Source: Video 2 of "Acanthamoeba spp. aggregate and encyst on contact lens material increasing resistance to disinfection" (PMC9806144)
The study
The authors place Acanthamoeba trophozoites (the motile form) of six strains on seven common soft contact lens materials and on a no-lens control, and follow their behaviour for 72 h.

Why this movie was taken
It is one of six such timelapses, one per strain; this one is ATCC 30461 (A. polyphaga, keratitis isolate). The strain is not printed in the frames and is taken from the file order. About 3,000 trophozoites per well in ¼ Ringer's solution (no nutrients) settled for 10 min before imaging. Eight labelled panels: lehfilcon A, comfilcon A, senofilcon A; samfilcon A, fanfilcon A, omafilcon A; etafilcon A, No Lens (polystyrene well); the ninth holds the clock and scale bar (2000 µm). Brightfield, 4×, 2×2 stitched, thresholded to binary: white is amoebae, single or touching, with no stain. Lenses are bowl-shaped; the control well is flat. One image every 3 min for 12 h, then 30 min blocks at 24, 48 and 72 h, so time jumps late in the movie.

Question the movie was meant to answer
How are the amoebae distributed on each surface over 72 h, and does this differ between materials?

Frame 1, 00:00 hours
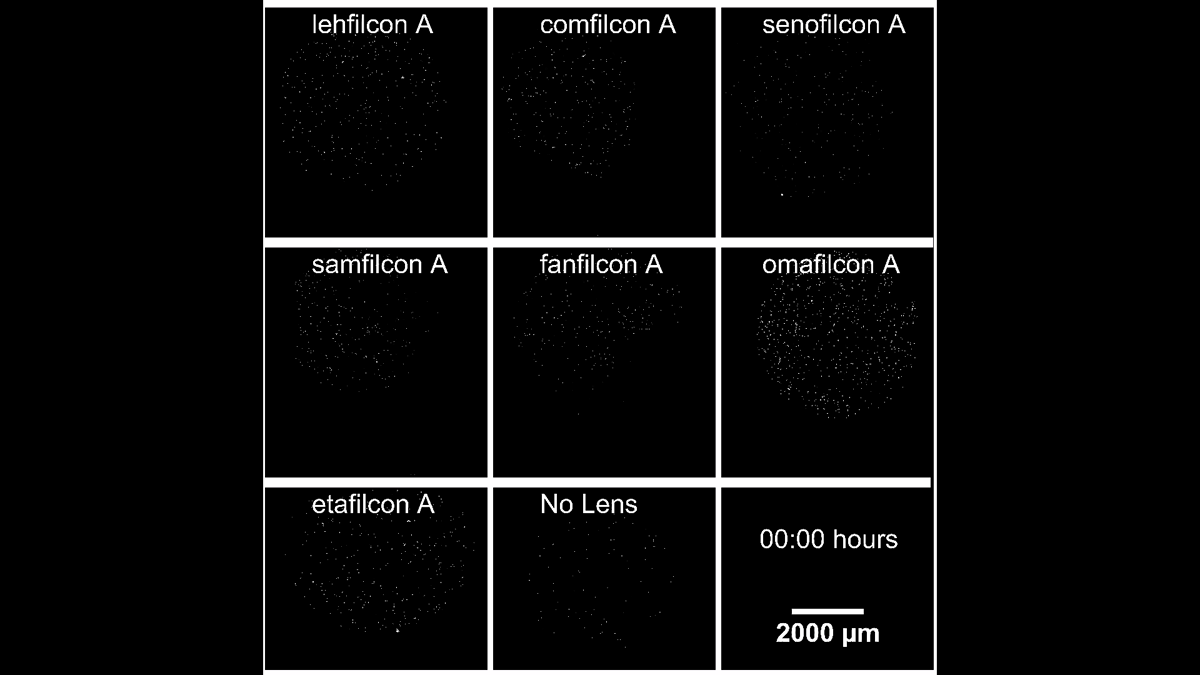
Each speck is an Acanthamoeba trophozoite, or a few touching, resting on a lens or, in the control, on bare polystyrene. In this genus the motile cell is typically about 15-45 µm across. It crawls by actin-driven extension of pseudopodia and grips surfaces with spiny acanthopodia, while a contractile vacuole expels water. It normally grazes on bacteria, but ¼ Ringer's provides no nutrients, so these cells must live on reserves while they search; prolonged starvation can drive encystment, which a binary outline cannot report directly. The experiment asks whether a lens's polymer and surface chemistry alter adhesion, crawling and cell-cell contact enough to change how the population spreads or gathers over 72 h.

After settling for 10 min, the amoebae are dispersed, mostly as separate small specks across roughly circular areas, with no large aggregates. A few larger spots, such as those near the lower margins on senofilcon A and etafilcon A, may be small groups or debris. Omafilcon A shows the most detected cells and the control among the fewest, despite similar seeding. This cannot yet be read as preference: uneven settling, lens curvature, and thresholding that misses flat or out-of-focus cells could all contribute. Each surface is therefore best compared with its own starting pattern.

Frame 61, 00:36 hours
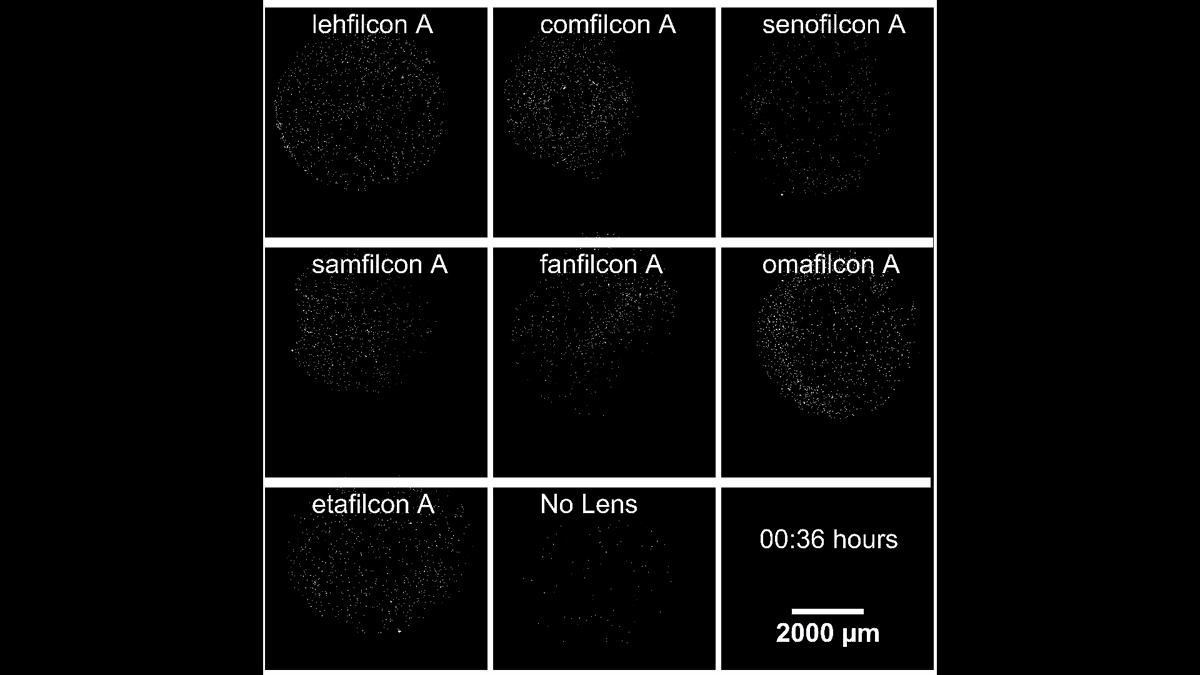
Amoebae are still joining the detectable population on the lenses, so 10 min did not bring every cell down and into view. Detected specks roughly double or triple on lehfilcon A, comfilcon A, samfilcon A, fanfilcon A and etafilcon A, and rise by about 40% on senofilcon A and omafilcon A, while the control stays sparse. Division cannot explain this: Acanthamoeba takes many hours to double even when fed. Late settling is likely, and cells changing shape or focus as they attach could also bring them above threshold.

The cells are also becoming unevenly spread. On omafilcon A they build up as a crescent along one side, which gains cells faster than the interior, although the interior does not thin; on fanfilcon A they form a diagonal band. Crawling probably contributes, but such one-sided patterns could also reflect lens tilt, fluid drift, uneven late settling or weakly attached cells sliding, so they do not show attraction between cells. Most amoebae remain separate, without large aggregates. The bright spots on senofilcon A and etafilcon A barely move, favouring debris or an immobile clump.

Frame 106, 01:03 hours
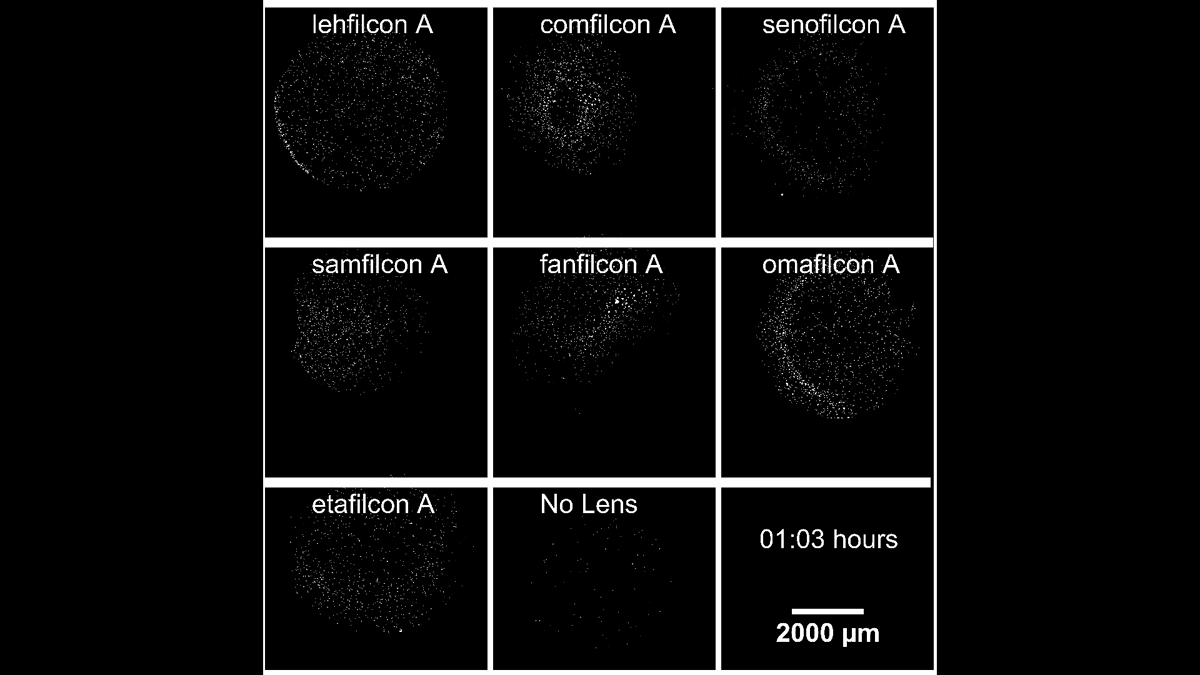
The amoebae are moving from scattered to locally crowded, and on fanfilcon A they now make the movie's first clear multicellular clumps. There, the diagonal band condenses toward its upper end, where neighbouring specks merge into larger spots while the opposite side of the lens thins, so redistribution contributes, not just new arrivals. The outlines show contact or overlap, but not whether acanthopodia or surface molecules hold the cells together.

On comfilcon A the amoebae tighten into a ring around a sparse centre. On omafilcon A the crescent sharpens and most of its length creeps inward by only about 50-110 µm, or 2-4 µm/min, well below the roughly 12 µm/min reported for single crawling trophozoites (PMC8398851). Crawling could easily supply this net drift, but random crawling alone would blur such a front, so a shared bias is likely, perhaps sliding down the curved lens, fluid flow or a chemical cue. Lehfilcon A instead gathers cells along one rim and senofilcon A forms a faint arc. The flat control forms no comparable pattern, fitting a role for curvature, though its few detected cells make it a weak test of material effects.

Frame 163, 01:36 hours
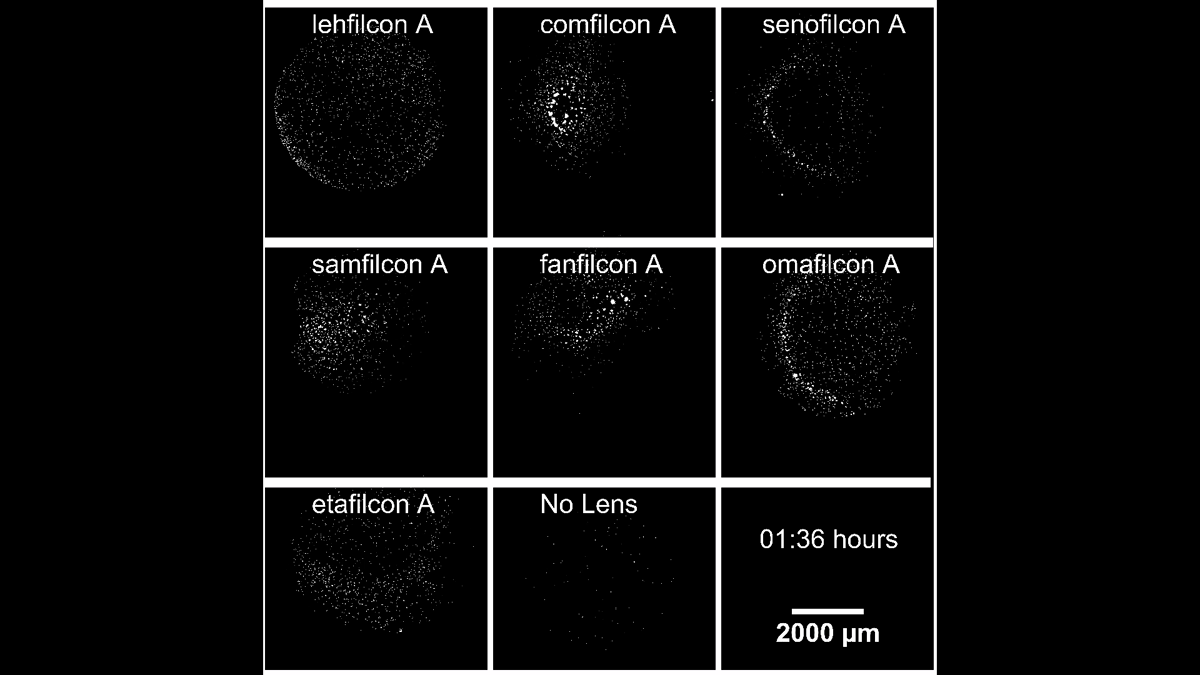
On several lenses the amoebae have gone from crowding to aggregating, and they clump where the earlier bands packed them most tightly. The comfilcon A ring breaks into discrete clumps within about 20 min, then keeps closing to roughly half its width as the outer population thins, so whole clumps are moving. Senofilcon A's arc and omafilcon A's crescent also become beaded, samfilcon A's dense zone develops small clusters, and fanfilcon A gains a second cluster zone. Beads rather than a smooth band suggest neighbours catch on contact and stay together, probably through surface adhesion, while slope or flow supplies the encounters.

Crowding alone seems insufficient: lehfilcon A's dense rim loosens and spreads inward without clumping. Those cells may still be crawling freely, or the force that gathered them may have weakened. Etafilcon A's band firms up and shifts inward but stays mostly separate cells. The control remains sparse and unclumped, with too few detected cells to test contact adhesion.

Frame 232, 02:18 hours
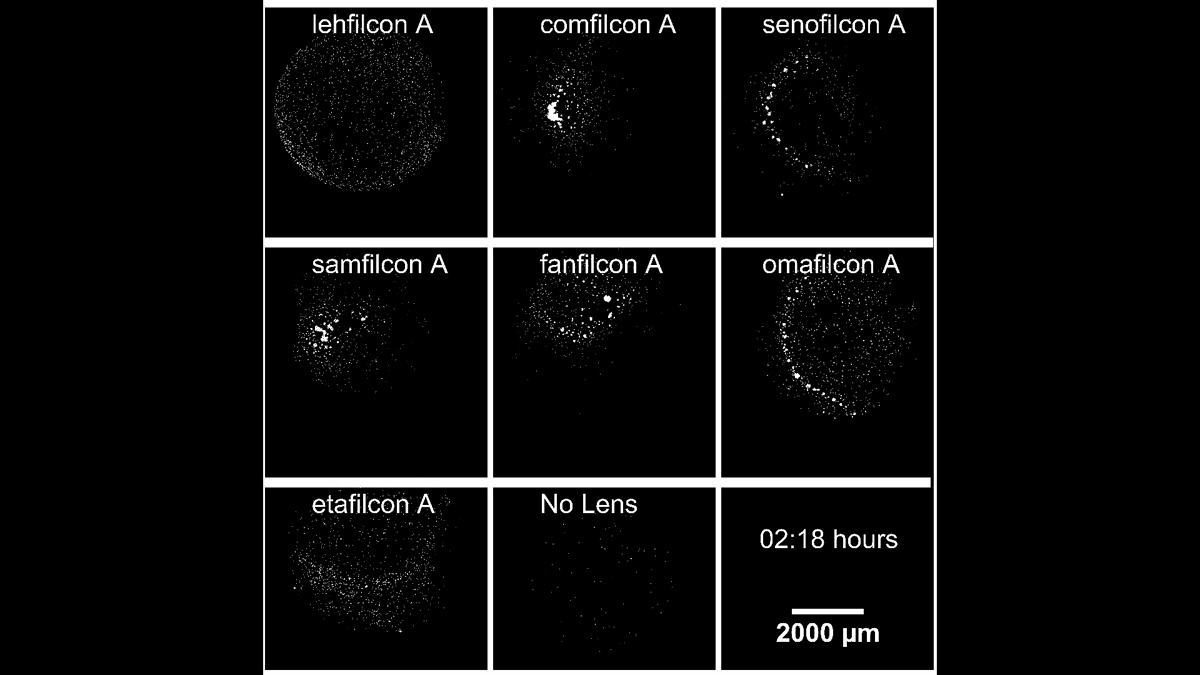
The aggregates are now coarsening: small clumps join and take up nearby cells, leaving fewer, larger ones. On comfilcon A the ring collapses toward one side within about 15 min, then compacts more slowly into a mass several hundred micrometres long, with small clumps still opposite. Samfilcon A's clusters join into an irregular, branched aggregate as its surroundings thin, and fanfilcon A's upper clumps combine into one dominant body. Contacts apparently persist, and whole clumps probably move by sliding or by the combined crawling of their cells.

On senofilcon A and omafilcon A, the arcs hardly shift while beads enlarge and gaps open between them. This favours short-range capture along the line over further inward sweeping; omafilcon A's many interior cells remain separate. Etafilcon A's band sharpens but stays mostly single cells, and lehfilcon A stays dispersed despite abundant amoebae, consistent with a surface effect on clumping, though different crowding could also explain it. The control remains too sparse to judge.

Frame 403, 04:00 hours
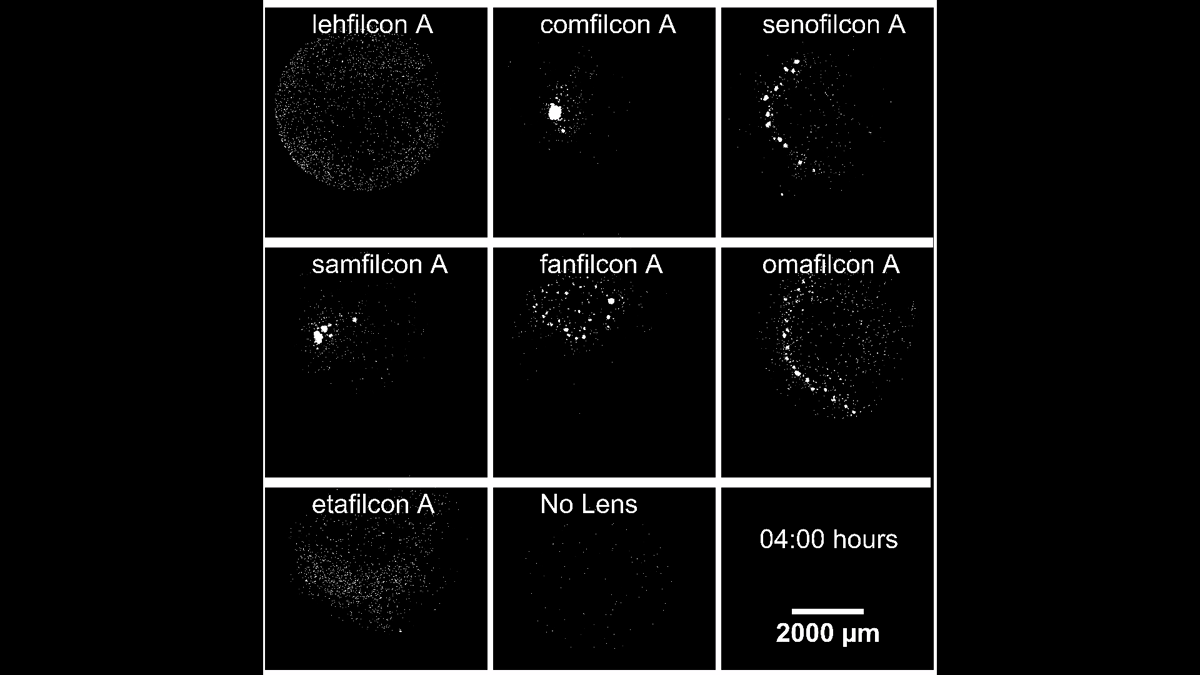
The amoebae's aggregates are now cohering and rounding up while the supply of single cells runs down. On comfilcon A the elongated mass shortens into a compact body about 400 µm across, mostly by 03:45, as small clumps join it and its surroundings empty. Samfilcon A's branched aggregate contracts into a few adjoining bodies. Rounding suggests that cells grip each other more strongly than the lens, so crawling and adhesion pull the group together, probably piling cells in layers that the outline cannot count.

Fanfilcon A's scattered cells instead gather into many small, separated clumps, and the beads on senofilcon A and omafilcon A persist as nearby single cells thin. This fits local capture until neighbours are exhausted, though some cells may simply have dropped below threshold.

Etafilcon A's narrow band loosens into a broad zone by about 02:51, much as lehfilcon A's rim did. Crowding there is reversible, strengthening the case that encounters alone do not make cells stick. Lehfilcon A stays dispersed, and the sparse control changes little.

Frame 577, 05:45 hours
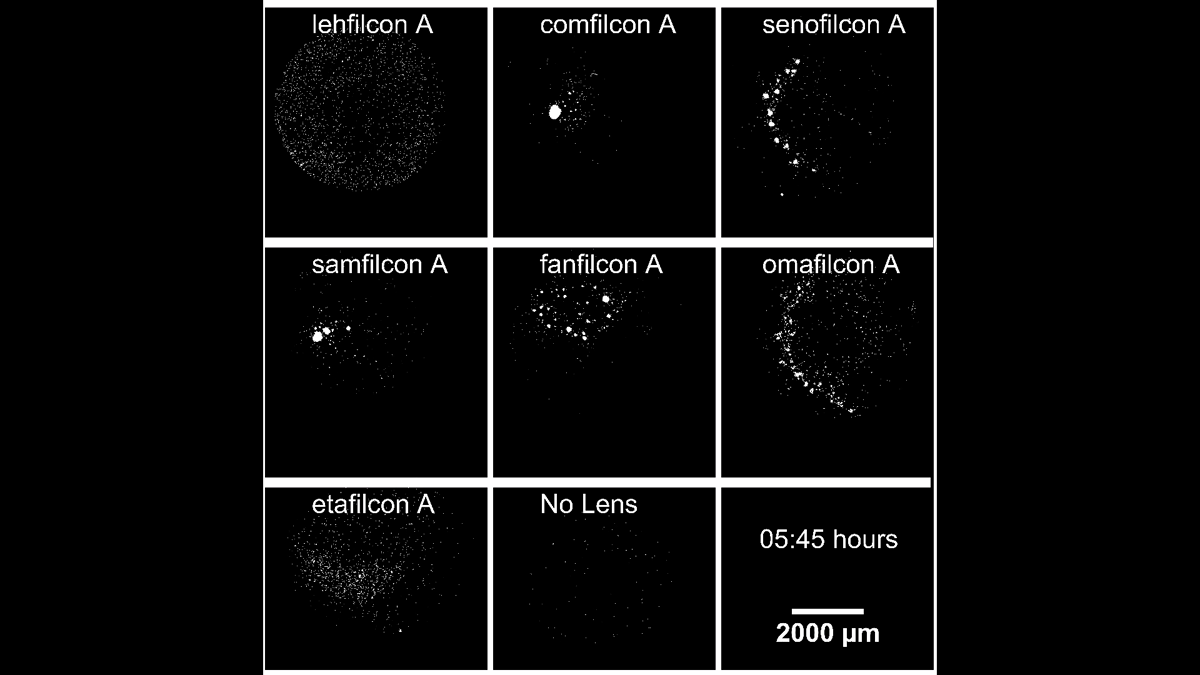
The amoebae's aggregates have largely stopped growing, and how firmly they hold now differs between lenses. On comfilcon A the last small clump beside the main body joins it by about 04:18, after which the body's outline shrinks by about a quarter as it smooths. Its cells are probably packing more tightly or piling higher, although some could be leaving. Samfilcon A's masses resolve into two rounded bodies, and a satellite clump closes on them from about 880 to 600 µm by 05:03, at 4-5 µm/min, then stalls. This suggests that large-scale gathering has waned and local cohesion is reshaping groups that have few free neighbours.

Omafilcon A begins to go the other way: from about 05:00 its neat beads loosen along parts of the arc, spreading into ragged groups and single cells, though many beads remain at 05:45. Cells there probably crawl out of clumps as others join, so contact is reversible, and the persistence I noted at 04:00 was temporary. Senofilcon A's arc and fanfilcon A's clumps rearrange only slightly.

Lehfilcon A's cells spread more evenly, as expected of unbound crawlers. Etafilcon A's zone tightens again and forms a few small groups but no large clumps, and the sparse control barely changes.

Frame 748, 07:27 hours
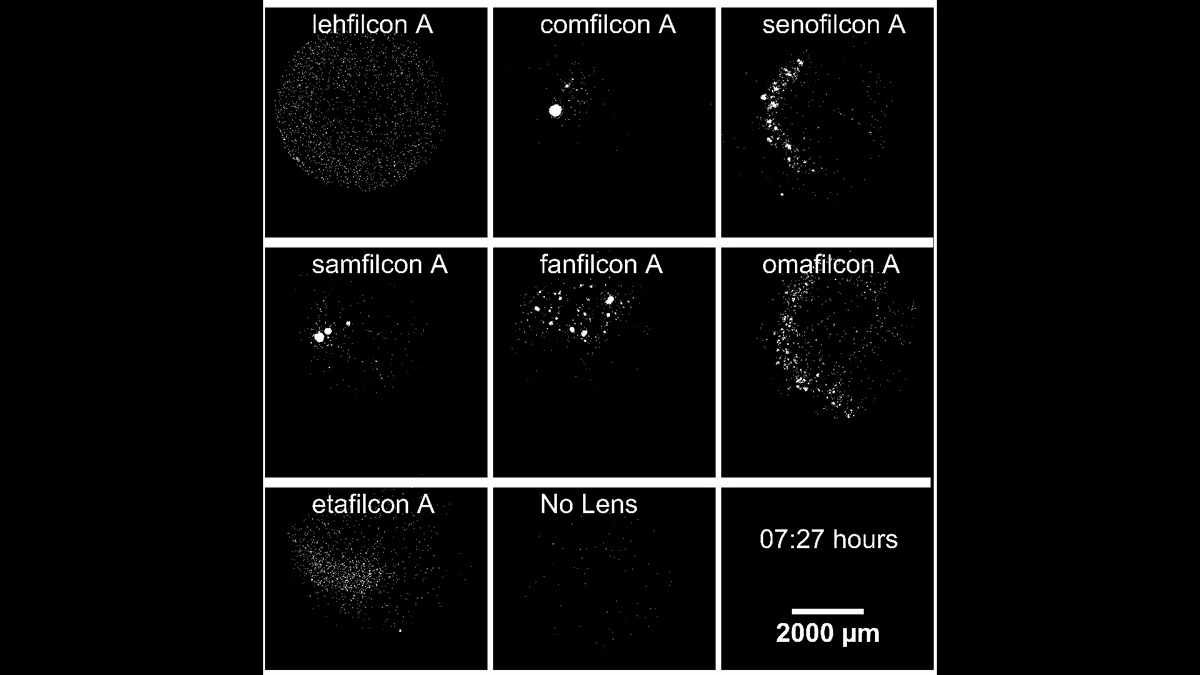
Aggregates are now following two fates: large ones stay cohesive, while small beads in the arcs come apart. On comfilcon A the main body shifts and changes shape until about 06:18, then settles into a nearly circular mass about 350 µm across. Its cells are therefore probably still pulling on one another and minimising exposed edge. Samfilcon A's two bodies also round but do not fuse, and the satellite stays about 600 µm off, so its earlier approach was not lasting attraction. Fanfilcon A still coarsens slowly: its largest clump takes in a neighbour after about 06:36 and begins to compact.

On senofilcon A, beads fray into a wider band of small clumps and single cells from about 06:36, as omafilcon A's did earlier; omafilcon A continues to loosen. Escape by crawling probably outpaces capture in small clumps, where more cells lie at the edge, though weaker adhesion on these lenses could also explain it. Etafilcon A's cells are crowded into a dense one-sided zone with only a few small groups, so crowding there still fails to build large aggregates. Lehfilcon A stays dispersed, and the control changes little.

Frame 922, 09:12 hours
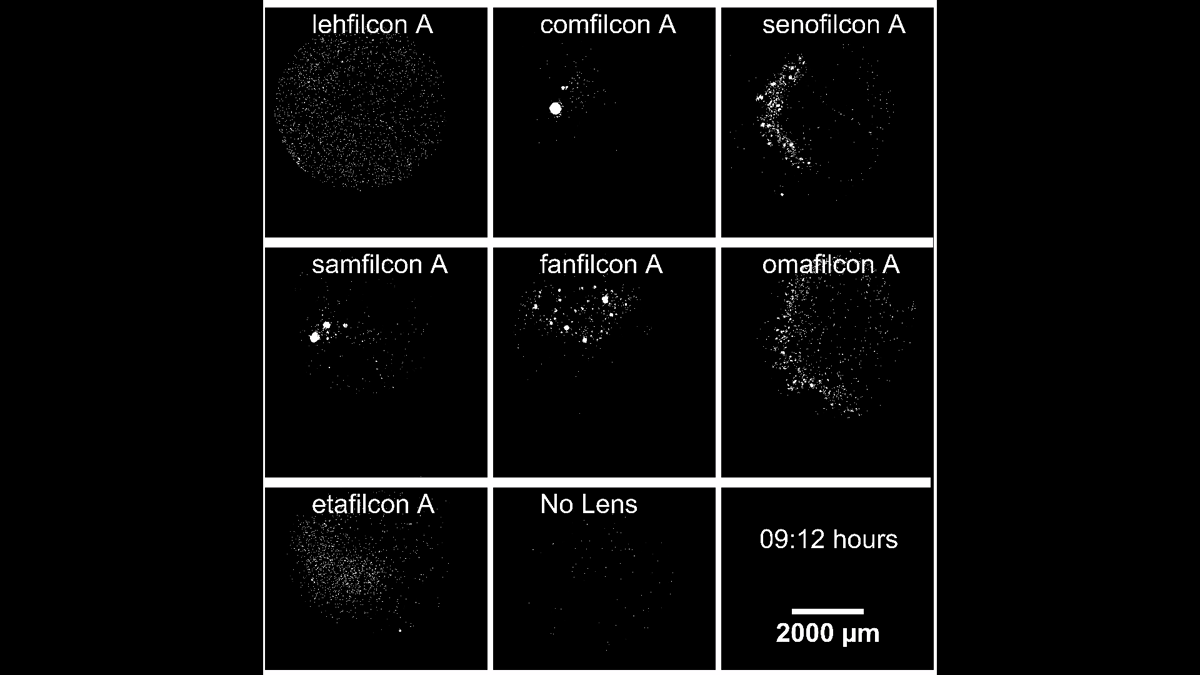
Gathering has given way to a slow exchange between clumps and free cells, and whole clumps can now move apart. On samfilcon A the two rounded bodies separate mainly after 08:00, their centres going from roughly 300 to almost 500 µm apart. On fanfilcon A a lower pair does the same, at a few µm/min. A rigid lens shift cannot widen these gaps, so cells in each clump are probably pulling on the surface together, though local slope or flow could help. Proximity alone therefore doesn't make clumps fuse, and nothing here suggests attraction between them.

Fanfilcon A's slow coarsening, noted at 07:27, has stalled: its main clump looks smaller and more loose cells surround the clumps. Senofilcon A's and omafilcon A's bands keep fraying, consistent with escape outpacing capture, and etafilcon A's zone loosens again. Comfilcon A's body stays compact without taking in its nearby small clump. Lehfilcon A stays evenly dispersed and the control sparse.

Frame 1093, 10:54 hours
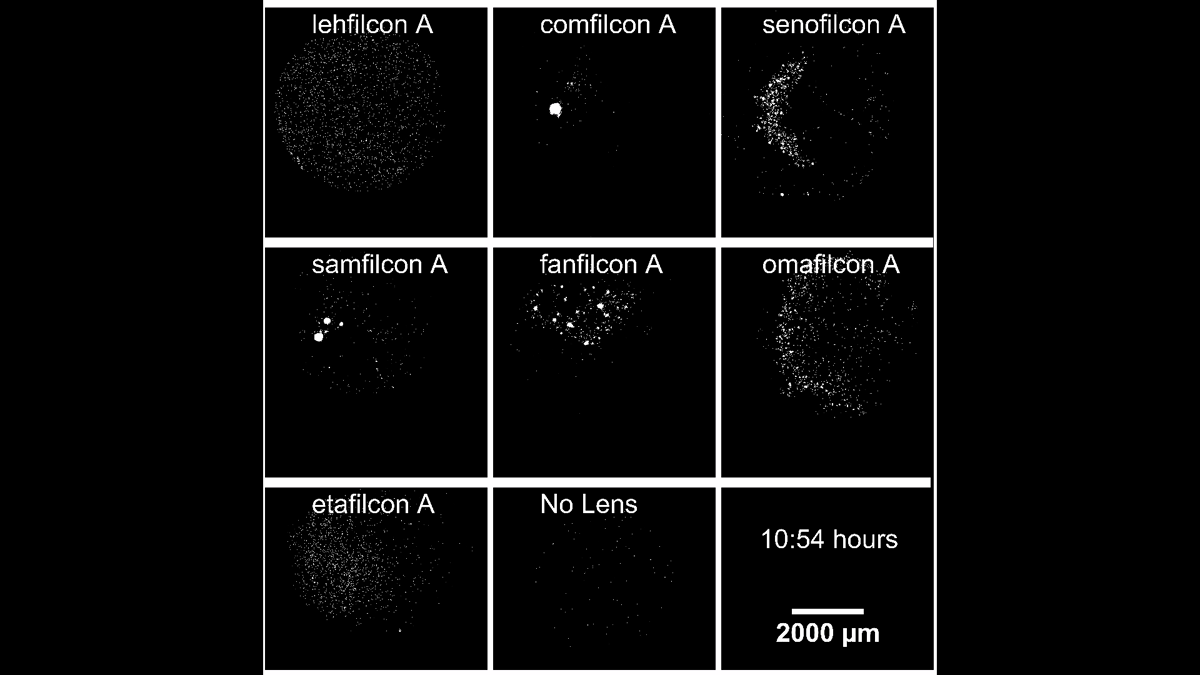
The largest aggregate can still capture neighbours while small clumps elsewhere dissolve. On comfilcon A the nearby small clump closes in from about 600 µm away, touches the main body by roughly 10:03 as a bud, and is absorbed by 10:21. That corrects my suggestion at 09:12 that the body had stopped taking clumps in. The approach averages about 7 µm/min, feasible for a crawling group, but one merger cannot separate attraction from sliding downslope. The absorbed cells evidently rearrange enough to erase the bud.

Samfilcon A's two bodies stop separating and stay near 500 µm apart; the lower one rounds up, and the satellite creeps closer at only about 1 µm/min.

Fanfilcon A's main clump shrinks further amid more loose cells, and senofilcon A's and omafilcon A's beads dwindle within their bands. Cells are probably leaving faster than they are recaptured. Etafilcon A's zone spreads, lehfilcon A stays dispersed, and the control remains sparse.

